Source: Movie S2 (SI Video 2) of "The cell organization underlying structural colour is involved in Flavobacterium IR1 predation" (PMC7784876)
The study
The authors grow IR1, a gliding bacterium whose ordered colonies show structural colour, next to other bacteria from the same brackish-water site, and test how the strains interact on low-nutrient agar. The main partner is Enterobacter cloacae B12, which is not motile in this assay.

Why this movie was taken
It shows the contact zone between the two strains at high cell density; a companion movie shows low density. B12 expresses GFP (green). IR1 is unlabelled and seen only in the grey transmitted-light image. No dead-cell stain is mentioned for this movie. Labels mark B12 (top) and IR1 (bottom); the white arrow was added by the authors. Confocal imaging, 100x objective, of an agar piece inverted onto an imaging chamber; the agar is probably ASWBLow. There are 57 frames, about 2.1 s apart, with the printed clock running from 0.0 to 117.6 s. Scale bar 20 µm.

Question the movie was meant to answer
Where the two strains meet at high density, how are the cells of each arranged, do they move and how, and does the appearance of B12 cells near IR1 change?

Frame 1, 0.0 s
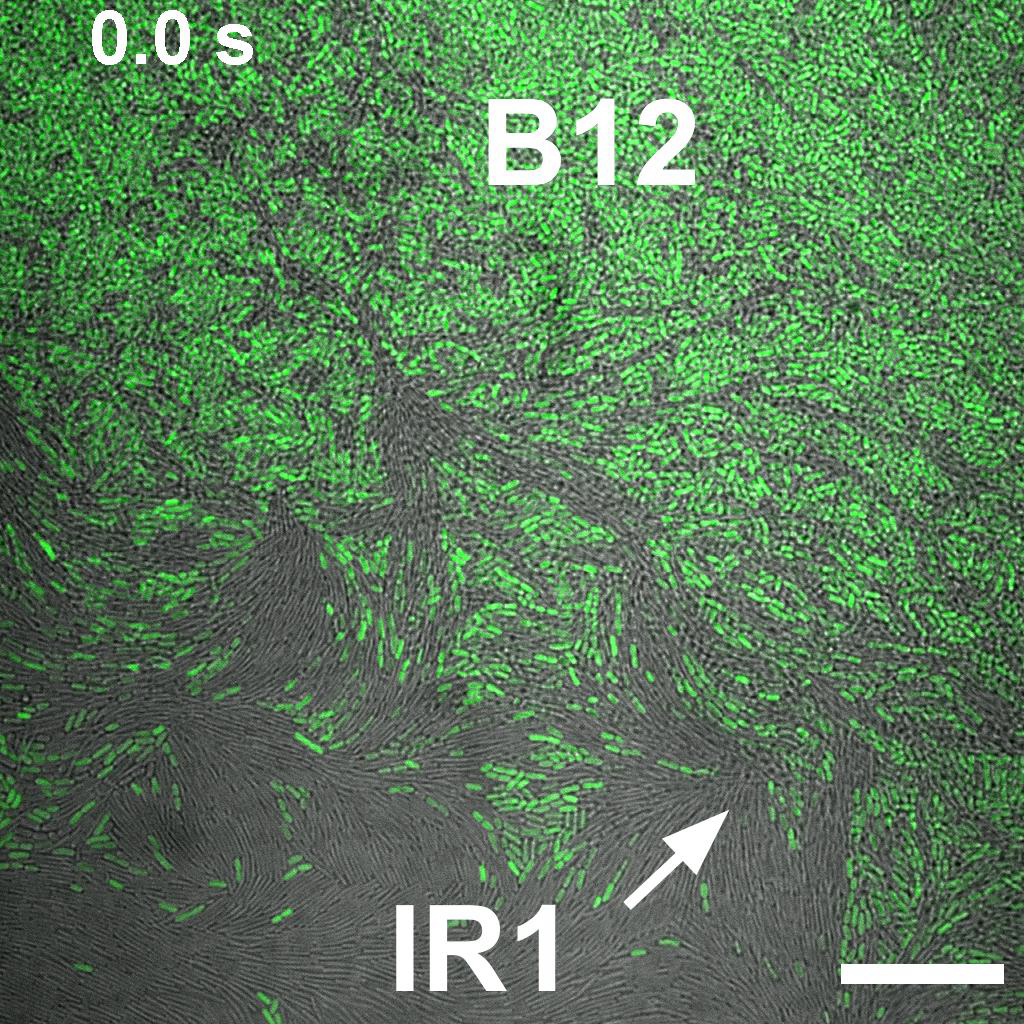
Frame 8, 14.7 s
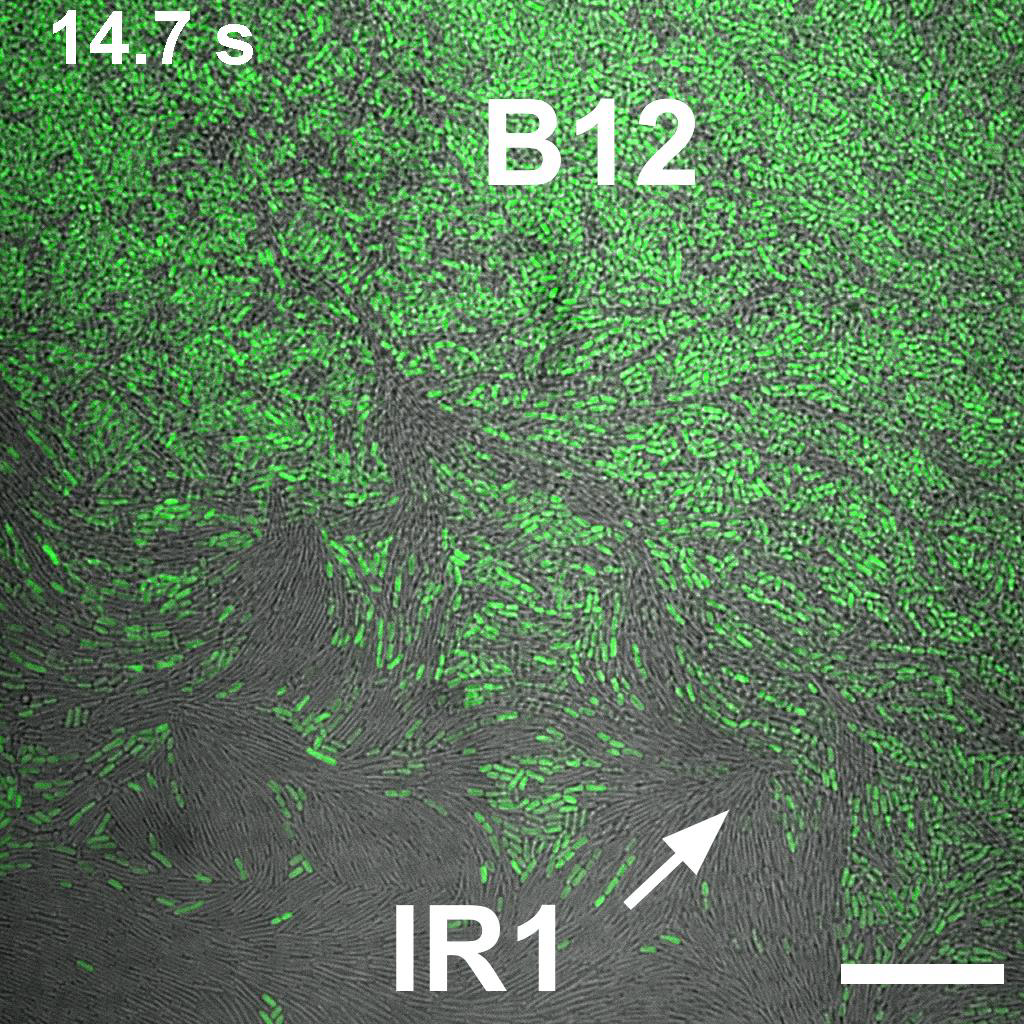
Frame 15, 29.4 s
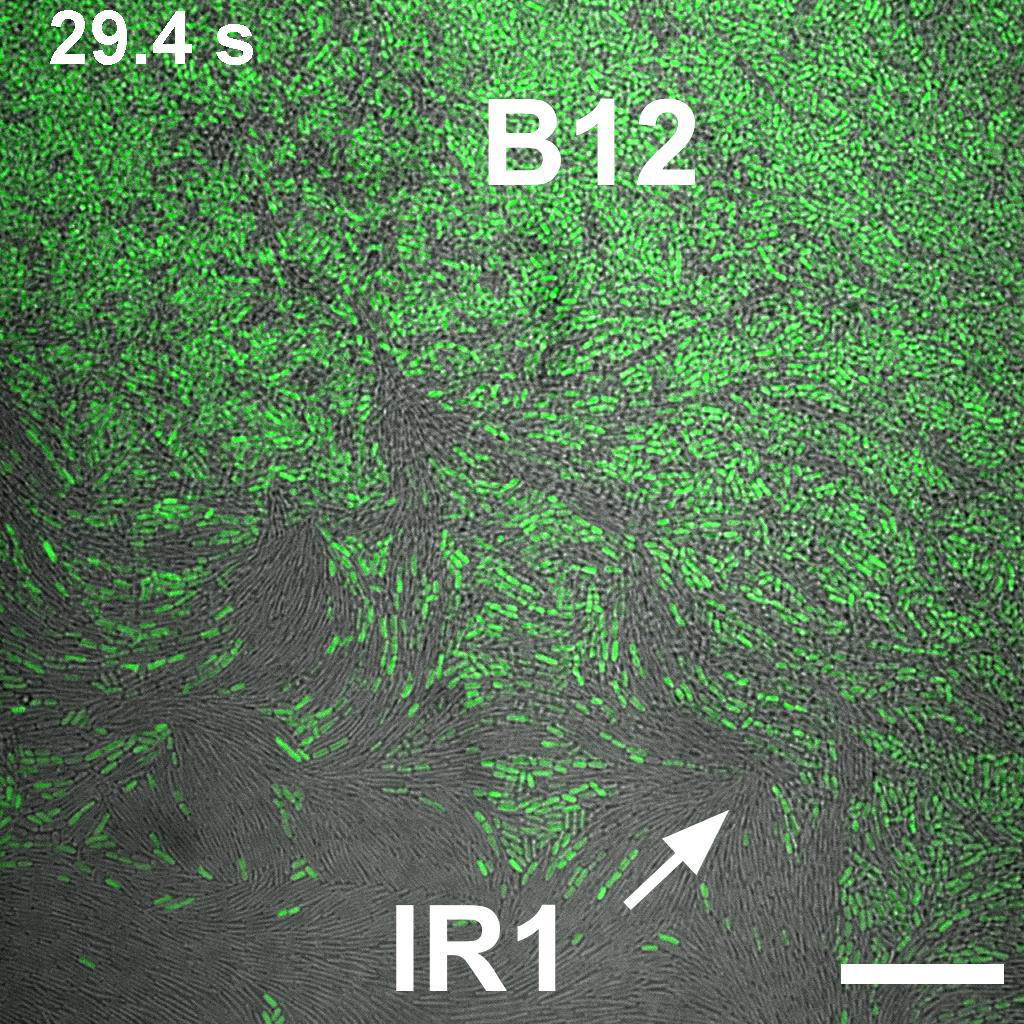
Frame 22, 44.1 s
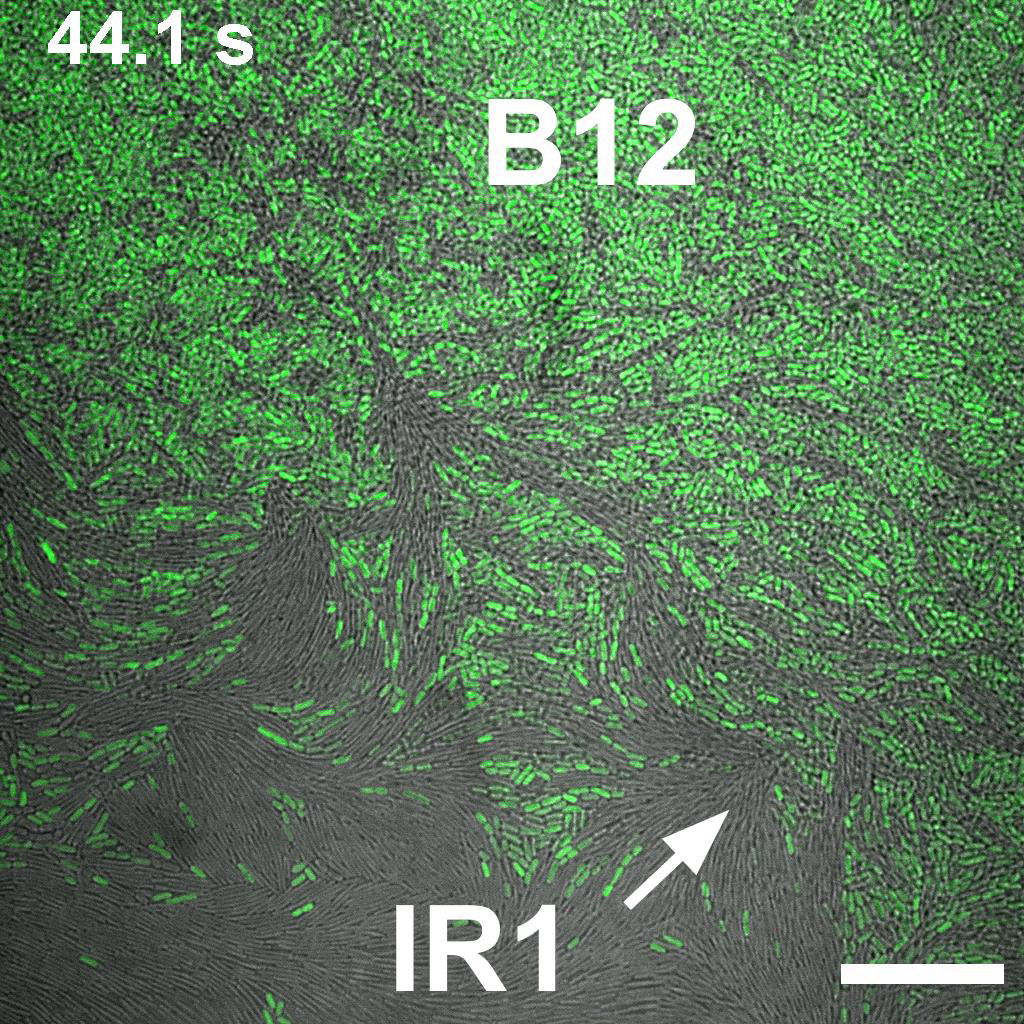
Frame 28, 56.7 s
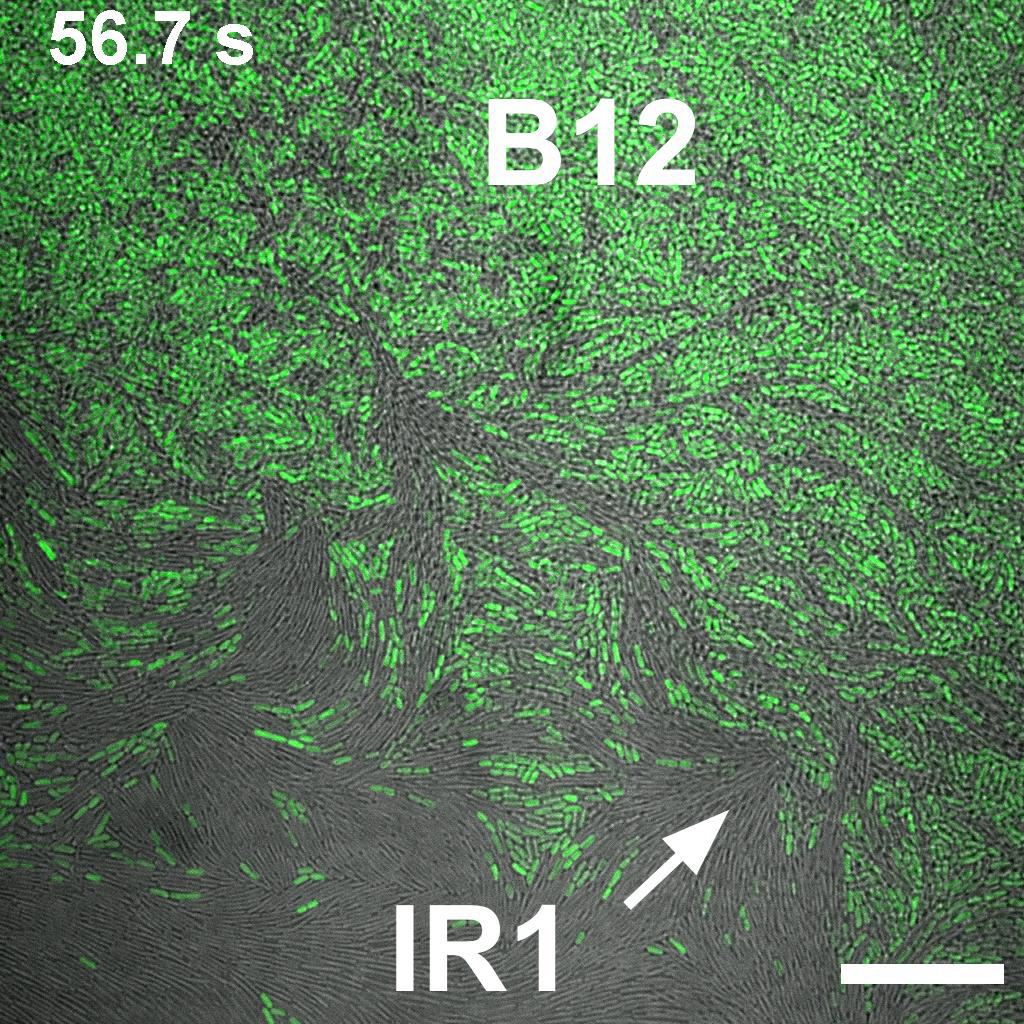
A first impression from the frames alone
One gliding sheet carries neighbouring B12 cargo in opposite directions while some cargo hardly moves. Seen: the bright long rod moves toward the arrow, reverses, and ends several micrometres away from it. Small B12 groups deeper in the sheet end roughly 4-6 µm toward the arrow side. A dim cluster only about 10 µm above them mostly stays put and only rearranges, although the IR1 texture around all of them is replaced every 2 s. Inference: the sheet may be divided into changing lanes a few micrometres wide with different net polarity, and cargo reads local imbalance, not gliding speed. Unequal sticking of B12 to the agar is an alternative. The background calls B12 non-motile and does not predict two-way transport within one sheet.

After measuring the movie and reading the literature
Prey cells shuffle both ways among gliding predators
In one two-minute movie, non-motile prey bacteria among densely packed gliding predators are moved back and forth by a few micrometres; some neighbours end up displaced in opposite directions, but no more often than chance, so traffic lanes are not shown.

First, what could not be tested: IR1 is unlabelled and was not tracked, and no movie shows non-gliding IR1 or inert rods. The cause of B12 movement is therefore inferred. The test that lanes need, an excess of oppositely moving neighbours, was run and came out negative.

Seen: non-motile B12 cells among dense gliding IR1 are displaced both ways. Of 124 long-lived tracks in the contact zone and sheet, 89 end more than 1 µm from their start and 51 make clear excursions in both directions; in packed B12 bulk the figures are 89 and 49 of 690. Two pairs about 4.5 µm apart move about 3 µm down and 2 µm up; a chain waits, then slides 4.2 µm to the arrow side; one cell of a deep pair goes out and back while its partner ends where it began. The reader's 4-6 µm for the deeper groups is too large, and the top-edge rod fades, so its end is unsure. Colour is frozen by the codec in many sparse blocks, so I used brightness.

Lanes are not supported. Aligned neighbours are opposed in 31 of 77 pairs at 2.5-6.5 µm, no more than chance, and this holds with local drift removed and in each part of the movie. One comparison leans their way: 20 of 44 opposed at 2.5-6 µm versus 26 of 93 at 6-12 µm (p=0.053). Lanes of 4 µm or less cannot be excluded; 6 µm lanes would probably have shown.

The motion is not a simple independent random walk either. Steps are larger along the cell axis and have no memory after 2.1 s, and a memoryless simulation matches the spread (rms 1.93 versus 1.98 µm). But 25-s windows keep direction 59±4% of the time, the zone has a small net drift, close neighbours share direction, and cells up to about 9 µm apart are opposed less than chance over two minutes (4 of 37 at 6.5-9 µm). Contact-zone movement is subdiffusive. Local jostling plus slow shared drift fits best.

In the one other movie, at low density, B12 hardly moves: 0.7% of 411 tracks exceed 1 µm. Sticking may hold some cells, though B12 crowding did not predict mobility.

The source text, Figs 2, 3 and 5 and supplementary legends show no such tracking. The nearest opened paper, on Cellulophaga carrying a non-motile bacterium, already establishes transport by a gliding flavobacterium. What is left as new is the short-range, two-way statistics in one movie.

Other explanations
(1) Lanes a few µm wide with opposite net polarity, ~0.12. Needed: excess of opposed neighbours a few µm apart. Came out negative: 17 of 41 (2.5-4.5 µm) and 14 of 36 (4.5-6.5 µm), inside or below the chance range; after removing local mean drift 21/39 and 11/33, also chance; no excess at these distances in halves or thirds of the movie (38). For: 20 of 44 opposed at 2.5-6 µm versus 26 of 93 at 6-12 µm (Fisher p=0.053, pairs not independent; 35, 38). Synthetic lanes: 6 µm lanes with half the variance predict +0.09±0.04 at 2.5-4.5 µm over 8 s, seen -0.03; 2-4 µm lanes are not excluded (31).
(2) Slow shared flow of the sheet as a contributor, ~0.6: see shared drift above; it explains the same-way movers, not the opposed ones.
(3) Unequal sticking or packing as a contributor to still cells, ~0.5: B12 is pinned in Movie S1 (26) and in dense bulk (23). Against: within the zone, mobility is unrelated to B12 neighbours (rho 0.06, p=0.36) and weakly to density (rho -0.16) and brightness (rho -0.30) (25).
(4) Artefact as the whole story, <0.05: frozen colour exaggerates stillness of dim cells; fading breaks one identity; luma kymographs still show movement and reversal (19).

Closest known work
Nearest opened: PMC12376047: gliding, structurally coloured Cellulophaga lytica carries a non-motile bacterium. Same: gliding flavobacterium moves a non-motile partner. Differs: net dispersal up to centimetres, no per-cell two-way tracks in the passages read. PMC10434198 (opened, 28): phage in Capnocytophaga gingivalis swarms, MSD exponent 1.22, along the swarm direction, carried by fluid; here about 0.75-1.15 and both ways. PMC11773418 (opened, 27): C. ochracea swarm flow; no two-way cargo in passages read. PMC6112710 (Shrivastava 2018, cargo transport, listed in 27) could not be opened (32), so prior two-way cargo is not ruled out. PMC9894751 (abstract only, 18). Left as new: only the micrometre-scale statistics of two-way prey movement in this one movie.

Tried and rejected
Green-minus-red tracking (9, 15) replaced by luma because of frozen colour (19). Whole-stage drift rejected (1). IR1 velocity not attempted: texture decorrelates in one frame (24). My earlier claim that neighbours move independently over two minutes, with zero mean, is withdrawn: checks show shared drift. The 50-s closest-neighbour correlation (0.87) was not relied on (n=32, null SD 0.36; 31). Long tracks favour slow cells: the contact-zone MSD at 17 s falls from 0.77 to 0.48 µm² as minimum length rises from 10 to 40 frames (35). A slight excess of opposed pairs at 13-20 µm in the last third (137 of 232 after drift removal; null up to 57%) was one of many bins and is not claimed (38).

